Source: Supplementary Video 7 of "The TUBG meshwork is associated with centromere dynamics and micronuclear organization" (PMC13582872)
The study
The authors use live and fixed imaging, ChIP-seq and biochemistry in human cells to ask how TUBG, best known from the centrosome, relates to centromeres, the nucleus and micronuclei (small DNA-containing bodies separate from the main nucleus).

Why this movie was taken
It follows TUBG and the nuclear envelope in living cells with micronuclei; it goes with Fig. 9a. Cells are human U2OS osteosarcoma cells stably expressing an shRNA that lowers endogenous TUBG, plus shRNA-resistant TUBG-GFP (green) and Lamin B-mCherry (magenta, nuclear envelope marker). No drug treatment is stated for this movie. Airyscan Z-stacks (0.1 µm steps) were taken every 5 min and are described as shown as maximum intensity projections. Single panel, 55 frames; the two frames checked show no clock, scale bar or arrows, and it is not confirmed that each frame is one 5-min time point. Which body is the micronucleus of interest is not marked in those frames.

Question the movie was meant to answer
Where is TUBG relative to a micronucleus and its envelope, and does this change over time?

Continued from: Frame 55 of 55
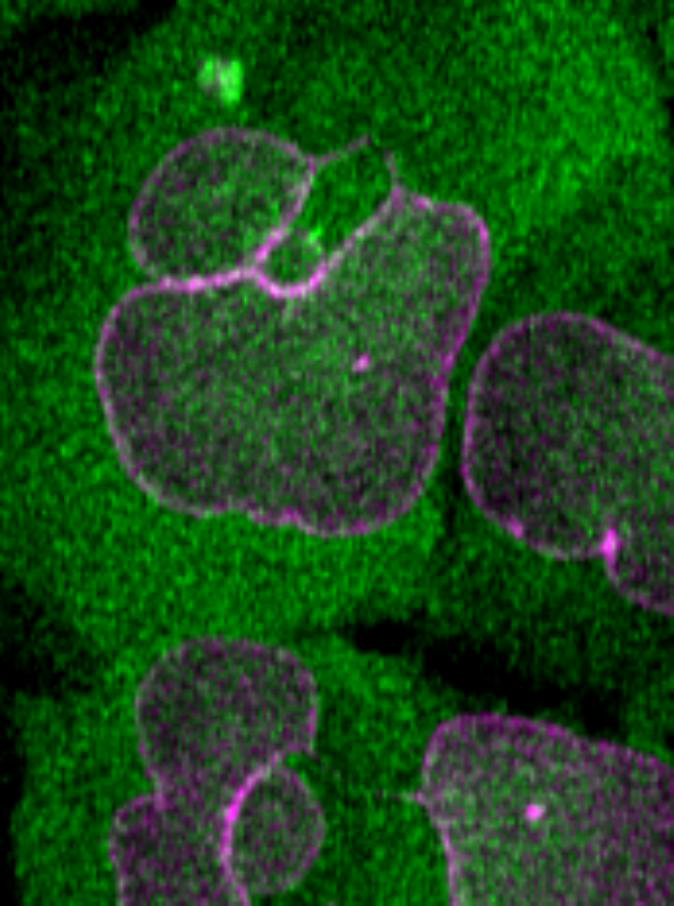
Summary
Lamin B-lined envelopes keep the nuclear compartments of these cells distinct while mechanical forces reshape them. TUBG is mostly cytoplasmic, with a weaker, grainy nuclear pool and bright foci that are probably centrosomes. Times assume 5 min per frame, which is unconfirmed.

A rounded neighbour with dispersed Lamin B cleaved in two at 20 to 25 min (frames 5 and 6), and both daughters had rimmed nuclei by 30 to 35 min (frames 7 and 8). In the central cell, the lobed and kidney-shaped nuclei repeatedly pressed together. From 110 min (frame 23) their Lamin B-dense partition opened, and by 175 min (frame 36) they shared one nucleoplasm in view, more likely lobes unfolding than true fusion.

The first micronucleus stayed wedged against the main nucleus, its ring present to the end. The second was a thinly ringed body with about 0.6 to 0.7 of cytoplasmic TUBG until 190 min (frame 39). TUBG entered at 195 min (frame 40), reached 1.8 times the cytoplasmic level by 200 min and more than twice by 205 min (frame 42). Its Lamin B ring could still be seen to 220 min (frame 45), then broke into patches. It detached from the small nucleus by 235 min and kept its TUBG to 270 min (frame 55), probably after its envelope barrier failed.

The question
The movie answers this largely by description. Inside the ringed first micronucleus TUBG stays at or slightly above the nuclear level (about 1.0 to 1.4 times); a bright focus sits beside it from about frame 22 and shifts around its edge without filling it. The second body changes: ringed and below cytoplasmic TUBG to frame 39, TUBG-rich within a visible Lamin B ring in frames 40 to 45, then TUBG-rich with patchy Lamin B to frame 55. TUBG filling therefore came before visible loss of the lamina ring, but in one body only. This fits a local break in the membrane, followed by collapse of the lamina around retained contents. Whether TUBG contributes to that collapse or merely marks it cannot be told. Lamin B does not report membrane integrity, there is no DNA marker, and the images resemble single sections rather than projections, so rupture remains inferred.

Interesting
1. TUBG fills the second body while its Lamin B ring persists for about 25 min (frames 40 to 45). A lamina-retaining membrane break is the simplest reading, and a sudden gain of import or binding inside an intact envelope is the main alternative. Confidence in the order is high, in the mechanism moderate. An NLS reporter, cGAS and a DNA dye imaged together would separate these.

2. The central cell keeps a space between its nuclei, bordered by a thin Lamin B strand, from frame 1 to 55. It starts poorer in TUBG than most of the cytoplasm but matches or exceeds nearby cytoplasm by about frames 41 to 44. It never shows nucleoplasmic Lamin B, so enclosed cytoplasm is favoured over a defective nucleus. Confidence is moderate. Electron tomography, or NLS and ER reporters with a DNA dye, would test this.

3. The partition between the two large nuclei opens from its micronucleus end (frames 23 to 36). It could be an unfolding lobe or, less likely, nuclear fusion. Confidence that they share nucleoplasm in view is high; confidence in the mechanism is moderate. Full Z-stacks and photoactivating a nuclear protein in one lobe beforehand would test for prior continuity.

4. In the bottom cell, the separated nuclei have pointed tips joined by a faint beaded Lamin B thread, most continuous in frames 53 and 54; in frame 55 pieces remain at both ends. It may be a chromatin-containing bridge; confidence is moderate. DNA and BAF labelling, plus laser cutting to look for recoil, would test this.

